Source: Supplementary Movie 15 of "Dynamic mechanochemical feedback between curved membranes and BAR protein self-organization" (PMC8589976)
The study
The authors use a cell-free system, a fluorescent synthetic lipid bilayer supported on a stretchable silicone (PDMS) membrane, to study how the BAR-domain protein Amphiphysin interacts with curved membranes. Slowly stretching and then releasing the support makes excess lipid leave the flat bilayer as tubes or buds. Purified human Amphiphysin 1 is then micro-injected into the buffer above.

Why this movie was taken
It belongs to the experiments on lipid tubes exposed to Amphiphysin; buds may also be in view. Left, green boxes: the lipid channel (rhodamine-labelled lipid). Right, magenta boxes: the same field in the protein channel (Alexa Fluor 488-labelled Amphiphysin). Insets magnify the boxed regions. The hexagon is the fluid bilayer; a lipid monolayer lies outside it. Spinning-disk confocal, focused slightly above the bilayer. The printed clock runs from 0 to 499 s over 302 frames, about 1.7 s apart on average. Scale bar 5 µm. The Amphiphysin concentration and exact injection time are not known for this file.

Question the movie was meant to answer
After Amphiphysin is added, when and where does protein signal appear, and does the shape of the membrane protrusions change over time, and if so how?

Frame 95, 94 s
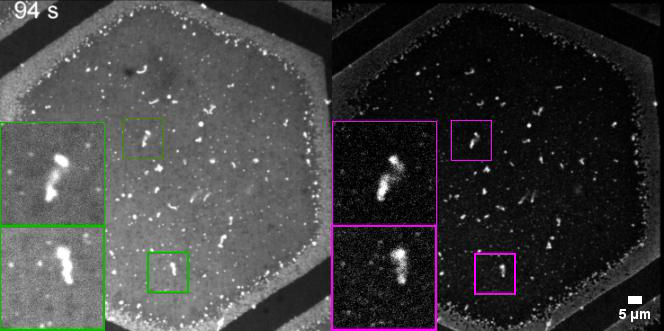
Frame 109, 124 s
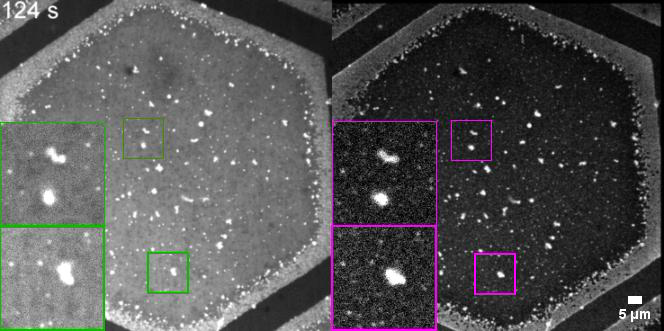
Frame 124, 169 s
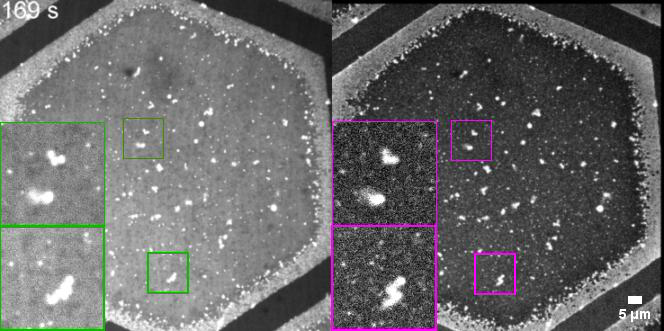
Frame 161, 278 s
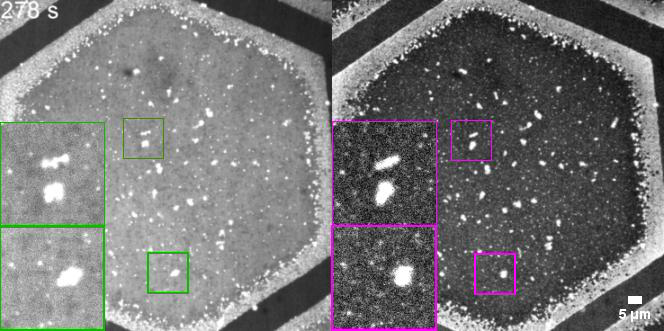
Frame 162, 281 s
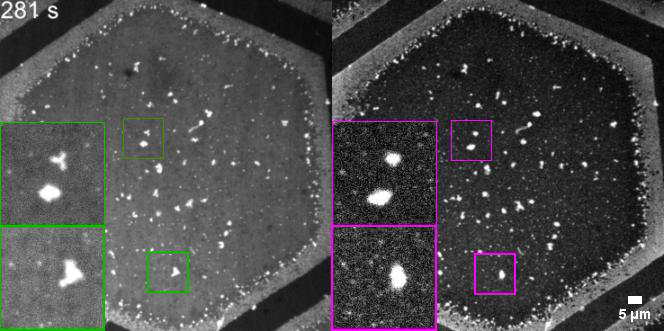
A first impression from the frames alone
Coated protrusions follow a non-monotonic path: filament, short lobed body, then thin tube. Seen: smooth filaments bind Amphiphysin by 30 s, then become short wide bodies (about 60-280 s). Lobed, waisted or beaded outlines follow, and later thin stalks and tubes. A single monotonic effect of bound protein would not predict shortening followed by extension. Inference: sparse, disordered protein might first favour swellings or pearls, and denser, mutually aligned crescents might later favour cylinders, with both coexisting in between. Alternatively, the first phase is passive relaxation toward buds and only the second is protein-driven. Lobes could also be folds or motion blur, and radius is unresolved.

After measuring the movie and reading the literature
Coated membrane tubes bead, crumple, then regrow thin
After the curved protein Amphiphysin binds, thick lipid tubes bead and crumple into short lumps and some later sprout thin tubes, a sequence the source paper already describes, shows and models.

Amphiphysin is a crescent-shaped protein that binds curved membrane. The first reader saw coated lipid tubes shrink into short lobed bodies before thin tubes appear, and guessed that sparse disordered protein makes pearls while dense aligned protein makes cylinders.

The limits come first. Tube radius and protein order cannot be measured here, there is no matched protein-free field, and the source paper already reports the sequence.

The shortening holds: 6 of 6 trackable tubes shortened by over a quarter. Across the field, objects longer than 3.5 um fall from 6.8 per frame at 23-45 s to 0.1 at 230-280 s, then reach 8.2 by the end, and the protein channel agrees. A display change at frame 162 exaggerates the rebound; windows of similar noise still dip and recover (4.3, 2.0, 5.3). Regrowth of the same tube is clear in one box, where a smooth tube becomes lumpy, compact and then stalked. It is not shown for most protrusions: 3 of 6 sites regrow against a detected minimum, and 0 of 6 against a better matched window. The longest late tube grew from a round bud, and one boxed body stays a cluster.

Is the first phase passive? Without protein, tubes also shorten, and in Movie 3 as quickly. But control bodies look smooth and round and do not form thin tubes. In Movie 14 thin objects persist for 400 s, then fall from 7.3 to 0.6 per frame as protein rises, although the fall starts slightly before the measured rise. In Movie 16, with unlabelled protein, lobed bodies separate into beads, some joined by faint strings; some of its tubes look bud-like earlier. In Movie 9 thin tubes grow within about 35 s of injection, mainly from buds. Protein therefore probably drives much of the first phase (0.75) and almost certainly the late thin tubes (0.93).

The paper cites this movie for tubes that pearl, become pearls joined by thin tubes, collapse on themselves through lost tension, and lengthen into thin tubes; it ascribes pearling to disordered low coverage and neck growth to aligned protein. Fig. 3b shows the sequence, Fig. 3c,d marks similar times, and Fig. 1d and Movie 3 are the control the reader asked for.

The reader rediscovered the paper's central result and proposed mechanism. What remains is the dip and partial recovery in projected length, which I did not find plotted and which the text covers as collapse. Novelty is low.

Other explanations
1. First phase is passive relaxation to buds, only the second protein-driven: about 0.2 as main cause. For: Movie 3 thin objects drop 2.2 to 0.4 within 100 s; the paper reports relaxation. Against: Movie 14 timing; bodies lobed, not round.
2. Lobes are folds of a uniform tube: about 0.1 alone. For: outlines crumple and change; the paper says pearled tubes collapsed on themselves. Against: discrete beads in Movie 16. Folding of a pearled chain is part of the best explanation.
3. Motion blur, saturation, focus or display change: about 0.03 for the whole sequence, but it clearly enlarges the measured rebound. Against: both channels agree and similar-noise windows still dip and recover.
4. Mixed populations, buds giving late tubes and tubes giving lumps: partly true. The longest tube comes from a bud; the lower inset is one tube passing all stages. How many others do so is not established.

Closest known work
PMC8589976 (source; opened): nearest; same movie, sequence, proposed mechanism and controls. Left over: the fall and partial recovery of projected length, which I did not find plotted.
PMC3995651 (BIN1 mutants; passages opened): budding structures at medium protein concentration, proposed as tubulation intermediates; no time course on preformed tubes.
PMC6787258 (Pacsin1 simulations; passages opened): one BAR protein gives wide tubes, thin tubes and pearling vesicles; no time sequence.
PMC4750063 (rod-protein tubulation simulations; abstract only): density affects tubulation dynamics.

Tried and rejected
Intensity relative to background gave the same U shape but depends on display offset; replaced by noise-scaled thresholds. At 15 MAD the lipid count is near zero in bright windows and was not used. Movie 3 was first run with an approximate scale and rerun. In Movie 3 all objects >3.5 um rose again from 2.3 to 3.7 per frame (100-600 s) and thin ones from 0.3 to 0.9 (600-900 s), with noise changing too; this is a small rise against my reading and shows the method's drift. Site tracking kept only six sites. Movies 4, 9 and 16 were judged by eye. Literature search was limited to PubMed Central; one author-name search found nothing relevant.

